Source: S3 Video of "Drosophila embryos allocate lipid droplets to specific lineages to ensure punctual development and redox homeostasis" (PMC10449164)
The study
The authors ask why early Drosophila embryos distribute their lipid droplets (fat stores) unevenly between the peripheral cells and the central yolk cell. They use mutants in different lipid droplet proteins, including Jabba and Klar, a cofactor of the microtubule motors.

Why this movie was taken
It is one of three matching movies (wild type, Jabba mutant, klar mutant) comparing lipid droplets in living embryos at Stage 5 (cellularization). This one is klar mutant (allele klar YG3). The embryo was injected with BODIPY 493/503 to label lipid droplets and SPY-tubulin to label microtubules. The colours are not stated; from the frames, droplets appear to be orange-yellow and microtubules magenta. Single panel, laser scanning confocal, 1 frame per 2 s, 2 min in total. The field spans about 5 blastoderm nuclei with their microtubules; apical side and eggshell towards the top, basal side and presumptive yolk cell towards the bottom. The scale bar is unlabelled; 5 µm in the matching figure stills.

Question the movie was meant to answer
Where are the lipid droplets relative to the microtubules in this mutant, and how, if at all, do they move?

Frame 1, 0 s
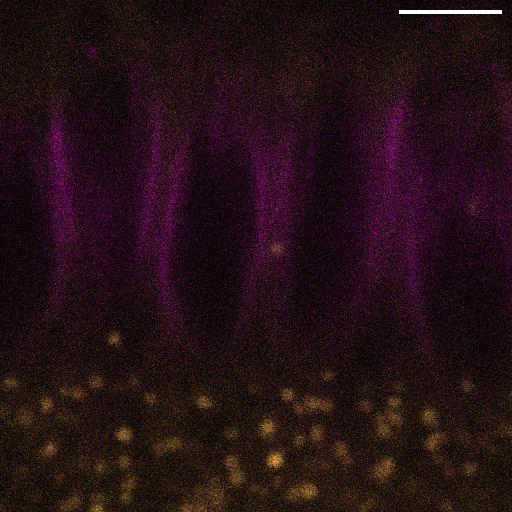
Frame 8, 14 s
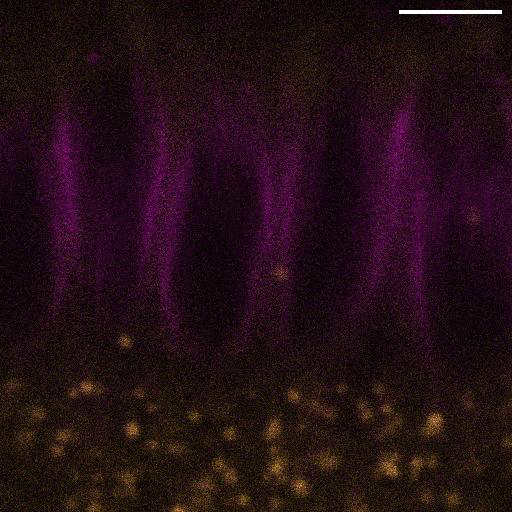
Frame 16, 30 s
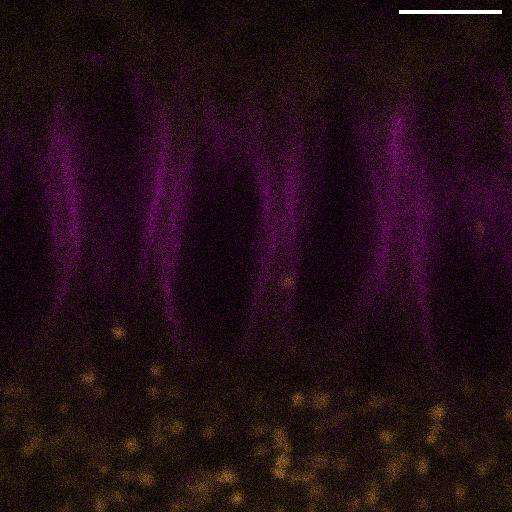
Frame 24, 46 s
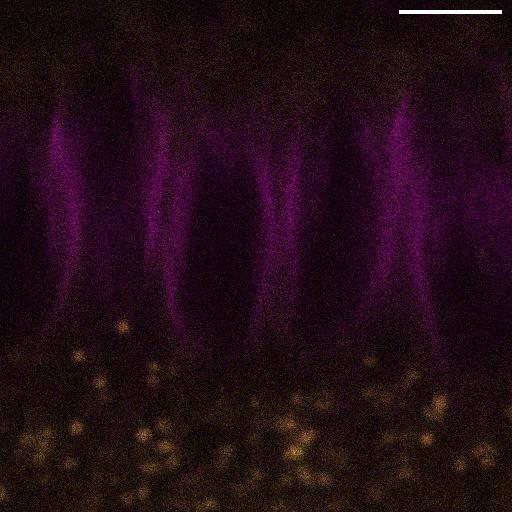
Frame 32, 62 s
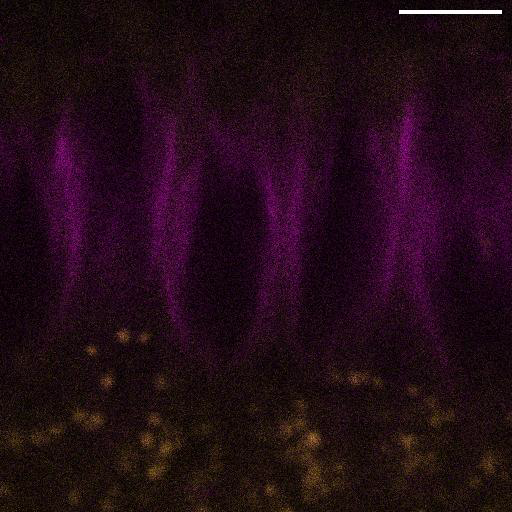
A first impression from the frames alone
Apical droplets appear where the section grazes the tubulin basket, not where it cuts mid-nucleus. Seen: the region between the two leftmost bundles has a diffuse SPY-tubulin haze, and droplets repeatedly rise beneath and into it. A similar haze at the right edge holds the dim high droplet. The nucleus between the second and third bundles is cleanly dark, and few droplets come near it. Inference: the uneven approach noted earlier may come from how the optical section cuts each basket. A grazing cut shows tracks and cargo, whereas a mid-nuclear cut shows excluded volume. If so, counts of droplets in baskets depend on the plane, which also weakens comparison with the wild-type movie.

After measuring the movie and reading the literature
Droplets avoid nuclei; tubulin haze adds nothing
In one klar-mutant fly embryo, tracked fat droplets at nuclear height lie in the lighter cytoplasm rather than in nuclei (0 of 12 tracks in the darkest third of the background), and the hazy microtubule signal over the left nucleus contains none, although droplets do gather just beneath it.

The decisive test, z-stacks with a nuclear marker, does not exist for this movie, so nuclear tilt and whole-basket counts stay untested.

In this klar-mutant embryo fat droplets mostly stay below the nuclei, as the authors say. The first reader saw them come closest where tubulin looks hazy, and suggested that a grazing section shows tracks and cargo while a mid-nuclear section shows excluded volume.

The haze is real: 30 over the left nucleus and 39 at the right edge against 18.5 in the clean dark nucleus. The uneven approach is real in this plane. Counting from the nuclei to just below them, the two hazy columns have 107 and 41 detections and the other three 9, 0 and 24, which favours the reader. But droplets do not enter the left haze: none in 61 frames. They stop 7-13 px beneath the nucleus.

BODIPY background marks each nucleus as a dark oval. The left haze overlies the tapering basal half of a nucleus that the section does cut. I infer that it is raised or tilted, leaving cytoplasm beneath. The right haze coincides with a lighter, probably internuclear, gap.

Tracked droplets avoid the darkest third of the background in all three movies, one embryo each: 0 of 12 tracks in klar, 1 of 61 in wild type, 0 of 20 in Jabba. Raw tubulin is high at many tracks, but once cytoplasm and depth are matched it is at chance: above the median in 4 of 12, 29 of 61 and 12 of 20. Two haze patches over Jabba nuclei are empty; wild-type haze between nuclei holds 81 detections. Typical droplets injected into dark places were all recovered.

So part of the interpretation stands: sectioned nuclei exclude droplets, and single-plane counts depend on what is cut. That grazed tubulin itself reveals cargo is not supported, though tubulin and cytoplasm overlap and a need for tracks within cytoplasm is not excluded.

One result goes against a purely geometric account. Measured from its own base, the second nucleus still has an emptier zone beneath it, 56-78 px against 7-13 for the left one. With one nucleus and three to five tracks per site, chance could give this.

No plane or per-nucleus analysis was found in the passages and figures read. The nearest opened paper counts droplets near nuclei by genotype. Fine per-nucleus comparison is weakened; the authors' coarse genotype contrast was not tested here. This is an ordinary sampling caution.

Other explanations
1. First reader's version, grazed basket shows tracks with cargo (about 15%). For: 2 of 2 hazy klar columns rank highest; wild-type haze 81 detections; raw tubulin thirds of tracks 1/4/7, 6/19/36, 1/2/17. Against: 3 haze patches over nuclei (klar N1, Jabba N0 and N2) hold 0 detections; no tubulin preference at matched cytoplasm. Column ranks give rho about 0.6 (klar, n=5), 0.4 (wild type, n=4) and near 0 (Jabba, n=4), worked by hand; far too few to test. Tracks being needed within cytoplasm is not excluded.
2. Real nucleus-to-nucleus difference in droplet advance (about 15%). For: N2 residual. Against: one nucleus, one plane, 2 min.
3. Chance arrangement of few droplets (about 20%). Only 5, 3 and 5 tracks below N1, N2 and N3.
4. Detection bias for typical droplets (<3%): injection recovery equal.
5. Drift or fading (<3%); the N1/N2 difference is present in the first block.

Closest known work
Nearest opened: PMC2582182 (BicD; passages). Same: microtubules pass above, between and below syncytial nuclei; DIC of droplets near nuclei with automated counts per frame by genotype. Differs: no passage found on grazing sections or per-nucleus counts. Left as new here: only the caution that, in these three movies, nuclear shadow rather than tubulin haze goes with droplet absence.
PMC10449164 (source; passages): same movie, droplets classed by height relative to nuclei; no plane analysis found.
PMC3051913 (passages): klar YG3 leaves the bulk of droplets in central yolk and disrupts Klar alpha and beta; nuclear migration defect described in photoreceptors.
PMC5511145 (passages): mitochondria around and below blastoderm nuclei, quantified through z-stacks.
PMC1794437 (passages): nuclei move basally 5-8 um in stage 5.
PMC12697561 (not opened, abstract from search): later nuclear dispersion.

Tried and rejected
Haze alone as predictor: not supported at matched cytoplasm, but per-column counts in klar lean towards it. Nuclear height alone: leaves a residual at N2. Hidden droplets: injection negative. Drift and fading: insufficient.
Results that vary with method: tubulin coefficient with temporal background -0.47 [-0.83, -0.07] klar, -0.62 [-1.49, 0.17] wild type, -0.30 [-1.08, 0.61] Jabba; with ring background -0.12 [-0.75, 0.48], -1.40 [-2.03, -0.61], -0.39 [-1.17, 0.51]. The negative values probably reflect collinearity with cytoplasm and are not read as avoidance. Exceptions to nuclear exclusion: 2 and 4 detections in two wild-type nuclear boxes and 3 in a Jabba one. The 7-sigma detector had 37 of 223 (klar) and 232 of 885 (wild type) false-peak equivalents, so the track, box and model tests were repeated at 9 sigma; the per-nucleus gaps in a check still use 7 sigma. A check stopped on a formatting error and was rerun as a check.

